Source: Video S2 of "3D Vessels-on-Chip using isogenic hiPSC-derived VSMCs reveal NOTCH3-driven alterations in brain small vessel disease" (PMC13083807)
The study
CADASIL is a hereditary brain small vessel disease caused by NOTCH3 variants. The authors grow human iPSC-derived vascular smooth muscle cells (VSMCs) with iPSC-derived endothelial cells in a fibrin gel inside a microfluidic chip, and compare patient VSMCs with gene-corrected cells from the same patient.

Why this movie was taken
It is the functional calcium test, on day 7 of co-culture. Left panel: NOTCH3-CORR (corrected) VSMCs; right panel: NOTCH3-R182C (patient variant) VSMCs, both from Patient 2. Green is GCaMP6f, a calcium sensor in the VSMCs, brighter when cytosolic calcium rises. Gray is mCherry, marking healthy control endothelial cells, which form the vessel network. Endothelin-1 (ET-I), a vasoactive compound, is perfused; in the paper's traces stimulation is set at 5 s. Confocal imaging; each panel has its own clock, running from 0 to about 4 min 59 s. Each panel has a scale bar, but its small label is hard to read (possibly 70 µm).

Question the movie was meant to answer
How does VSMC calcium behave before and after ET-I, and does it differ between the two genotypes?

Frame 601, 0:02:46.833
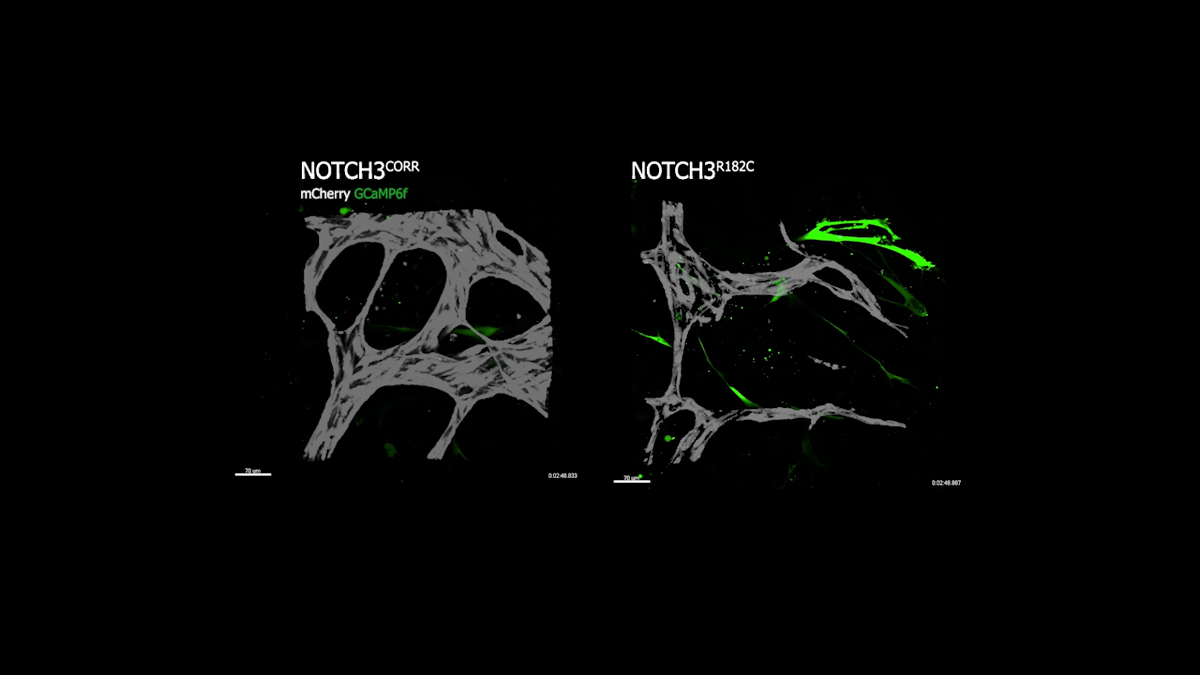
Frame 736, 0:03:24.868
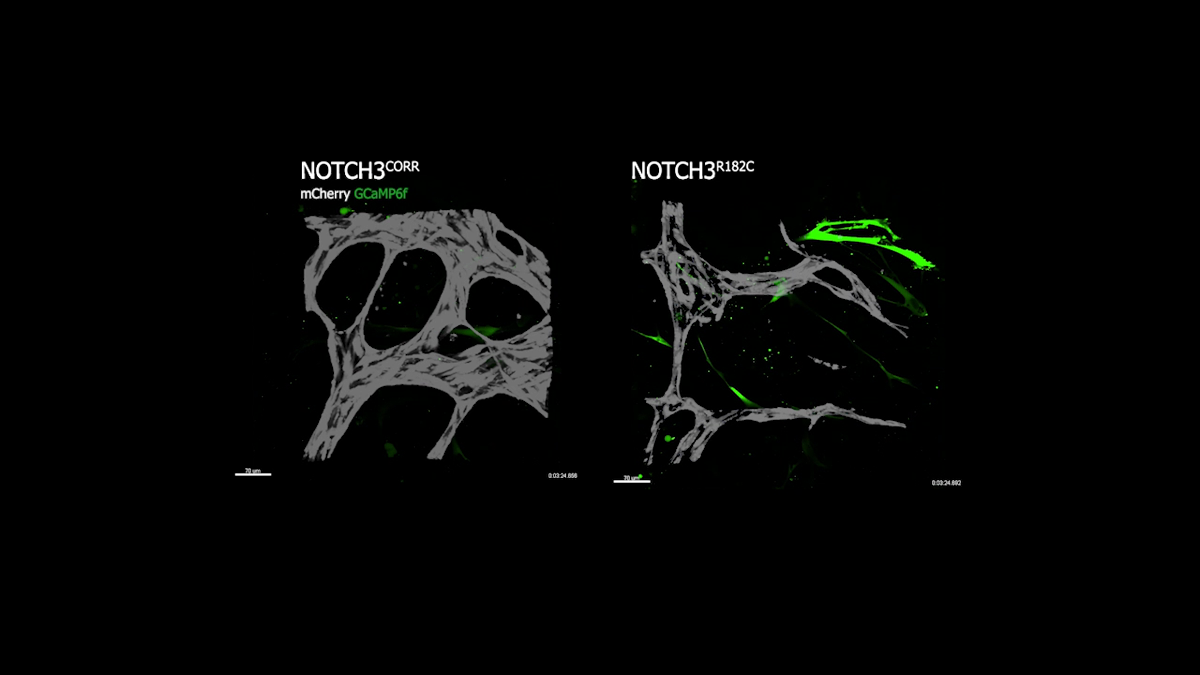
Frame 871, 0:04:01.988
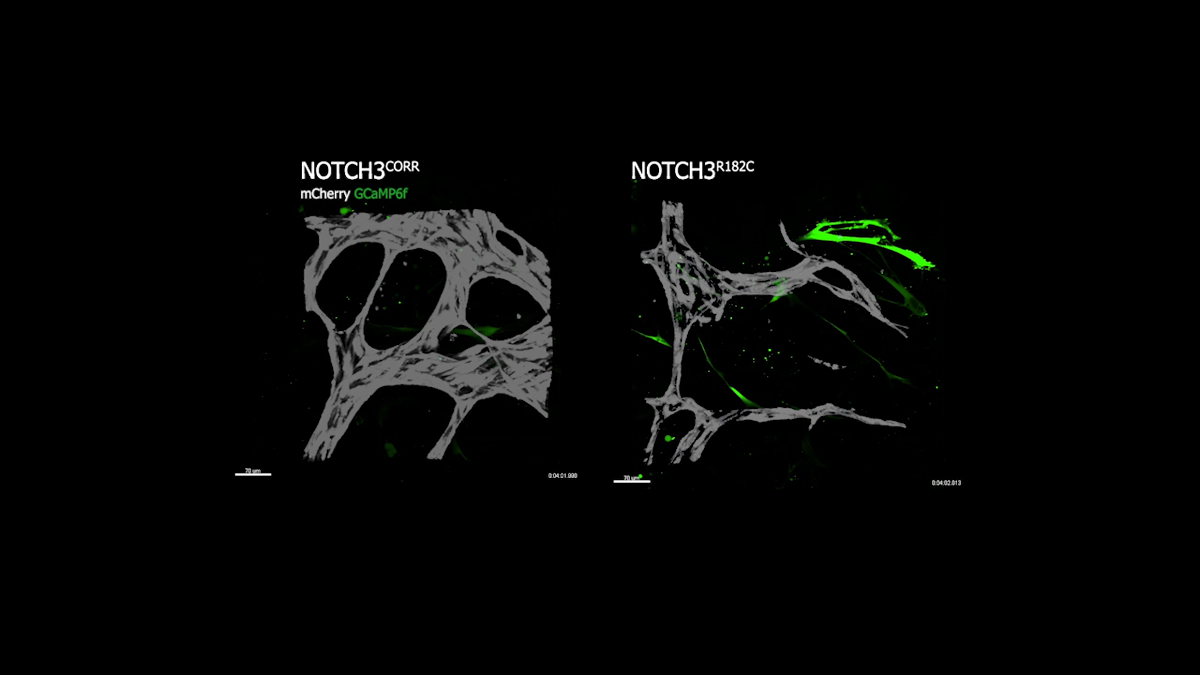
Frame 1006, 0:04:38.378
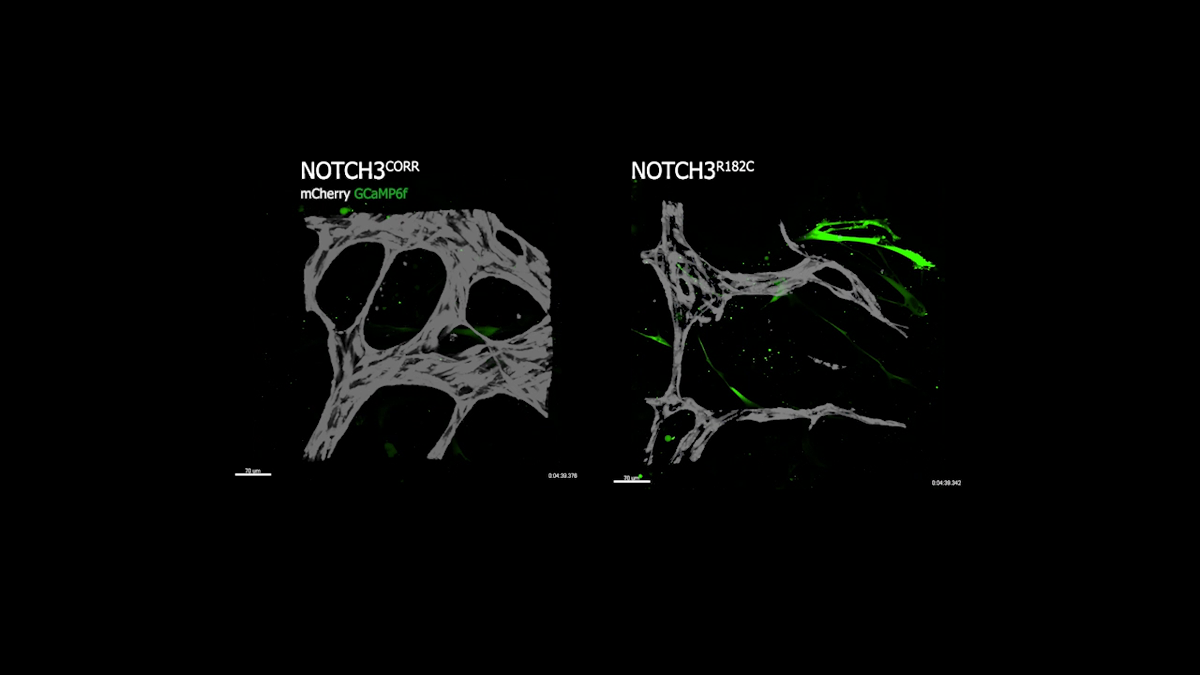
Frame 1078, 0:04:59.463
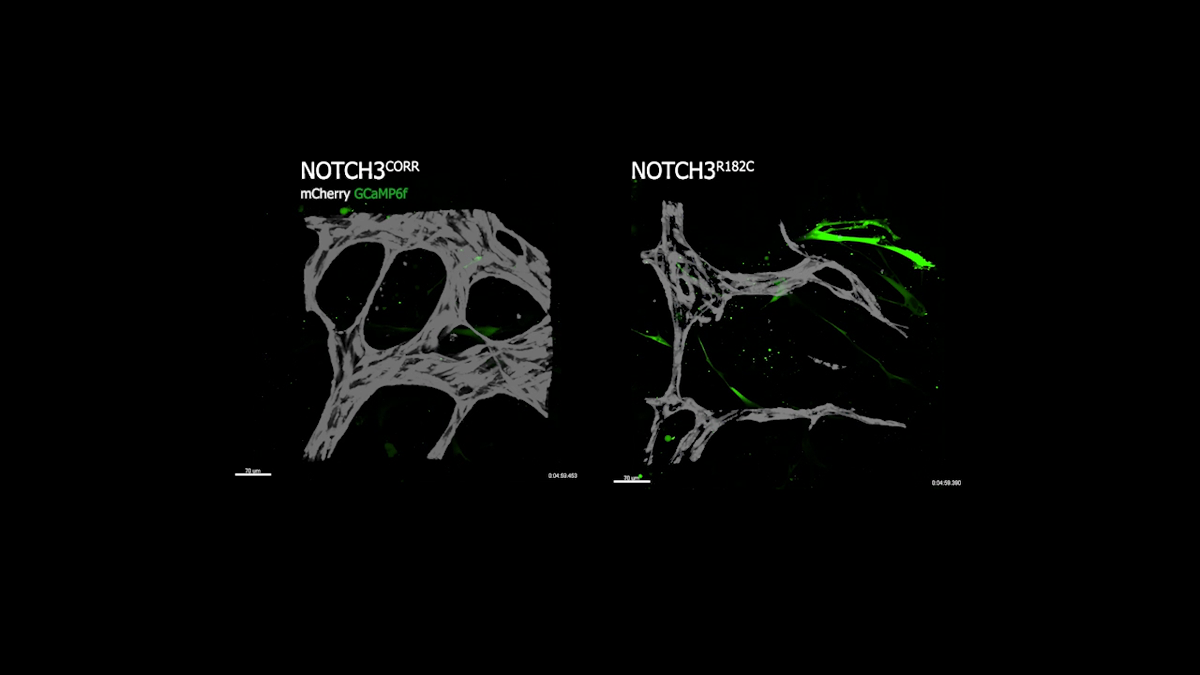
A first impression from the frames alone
Late corrected-VSMC transients fall on a shared ~35 s grid, with two processes alternating about half a cycle apart. Seen: the mesh-opening process peaks near 154 and 223 s and is rising again from about 294 s. The forked outside process peaks near 189 and 258 s. Each site repeats after about 70 s, and the two alternate every 34-35 s. The junction cell fires at 185 and 291 s, 106 s apart, which is close to three such steps. The two thin processes lie roughly in line with each other and with the gel-spanning cell, so a connection hidden behind the vessel is possible. Established: VSMCs can oscillate through IP3-driven release and SERCA refilling. Inference: alternation could mean coupled oscillators, a slow signal passing back and forth along a hidden strand, or a common rhythmic driver in the chip. With two or three events per site, chance is a serious alternative.

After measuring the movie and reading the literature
Late calcium pulses: real, but no shared clock
After endothelin-1, parts of the corrected smooth muscle cells give isolated late calcium pulses, but the apparent shared 35-second rhythm is not supported once the omitted pulses are counted, and two of its three "sites" are probably the tail and the body of one cell.

What could not be tested comes first. There are no raw GCaMP data, 3D stack, longer recording or blockers, so coupling and mechanism stay open. The other movie has no calcium signal.

After the first endothelin-1 response fades, parts of the corrected culture brighten again. All six peaks the reader listed are real: the mesh process at 154 and 223 s, the forked process at 189 and 259 s, the junction VSMC at 185 and 291 s. Drift is nil and video keyframes recur every ~20 s, so neither explains them.

The shared rhythm is not supported. The mesh process's onset intervals are 68 and then 80 s. A right-edge site the reader left out is off the 34.6 s grid in both its late events, by more than 10 s. The evidence is mixed, however. The three chosen sites cluster in phase (p=0.003, or 0.04 with the third mesh event); with all nine peaks p=0.24, and most of that change comes from the right-edge site. With so few events, selection and coincidence are the likeliest account, about 75%. Flow was gravity-driven, so no pump set a beat, and the gel-spanning cell proposed as a link is quiet at 189 and 259 s.

Figure 5D changes the anatomy. The movie hides cells behind an opaque vessel surface; the figure shows the same field without it. At 50 and 300 s a continuous process runs from the junction cell to where the mesh process ends, with a 4.5 px mismatch in a fit whose residuals reach 7 px. The "mesh process" is probably that cell's tail, so two of the three sites are one cell, unless a thin second cell abuts it.

Within that one presumed cell, timing differs. The body event at 185 s leaves the tail flat for 20 s. The body event at 291 s is followed by a tail rise from 297 s, so spread is possible there. Tail events at 154 and 223 s show no body rise, but the body sits at the display floor, so weak rises would be missed. In both early responses, body and tail rose together. This is one example, not a population.

The paper reports late events as "secondary peaks" with duration and kinetics (Figs 5F-I, 6C-E); I found nothing on intervals, synchrony or subcellular site. Asynchronous soma and process signals are known in brain capillary pericytes (PMC8294852), and unsynchronised agonist waves in VSMCs (PMC3567057). What is left is one probable new case of a known behaviour.

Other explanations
1. Coupled antiphase oscillators or a slow shuttling signal: about 12%. For: two 69 s intervals, half a cycle apart; residual clustering of the three chosen sites. Against: third mesh interval ~80 s; the gel-spanning cell proposed as the link shows no matching transient at 189 or 258 s; Fig 5D joins the mesh process to the junction cell instead. A hidden link to the fork could not be tested; Fig 5D shows only faint fragments. 
2. Common rhythmic driver in chip or stage: about 3%. Against: gravity-driven flow, no pump in the Methods; zero measured drift, no matching debris signal. For: weak 35-37 s power in the gray rendering, unexplained. 
3. Compression or rendering artefact making the transients: about 3%. Against: keyframe steps every ~20 s; events are cell-shaped with seconds-long rises and decays. 
4. Mesh process is a separate thin cell abutting the junction cell: about 20%. It would explain the separate timing with no compartments; the figure is too small to exclude it. 
5. A loose intrinsic 70-105 s recurrence at each site without coupling: compatible with the best account; 1-2 intervals per site cannot establish it. 
(Rival 4 concerns anatomy and is not exclusive with the others.)

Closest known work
Nearest: PMC8294852 (opened at passages): mouse brain capillary pericytes show asynchronous Ca2+ signals between soma and processes, in microdomains, whereas SMCs and ensheathing pericytes were synchronous; ET-1 raises pericyte Ca2+. Same: a mural cell whose process and body signal separately. Differs: basal activity in vivo and in slices, not human iPSC-VSMCs on a chip after ET-1. What is left as new: one probable example in that setting. 
PMC3567057 (opened at passages): ET-1-evoked IP3-receptor waves of SR depletion in cultured rat VSMCs, and background on asynchronous repetitive Ca2+ waves among VSMCs in intact artery. Same: agonist, cell class, unsynchronised firing. Differs: SR sensor, 2D. 
PMC8452600 (opened at passages): parent chip with GCaMP6f VSMCs and ET-1; kinetics, nothing on periodicity or compartments in the passages returned. 
PMC6449838 (not opened; listing): Ca2+ release in 2D hiPSC-VSMCs. 
Searches on antiphase coupled mural cells and subcellular VSMC compartments listed nothing closer.

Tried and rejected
Phase-clustering with six different event sets: mixed, reported in full. Lomb-Scargle for a shared driver: none in debris or background, weak power in gray. Keyframe, drift and flash-frame checks. Simple tail-to-body wave: not seen at 154 or 223 s, within the display floor. Forked-process kymograph: half-rise within ~2 s along its length, no usable direction. Enlarged Fig 5D for a fork-to-gel-cell link: undecided. Blob detection in both panels was swamped by compression steps and specks; it re-found the right-edge events (109, 213 s) but gives no usable R182C comparison. Withdrawn from my first draft: that both body events failed to enter the tail, and that the figure and movie tips match exactly.

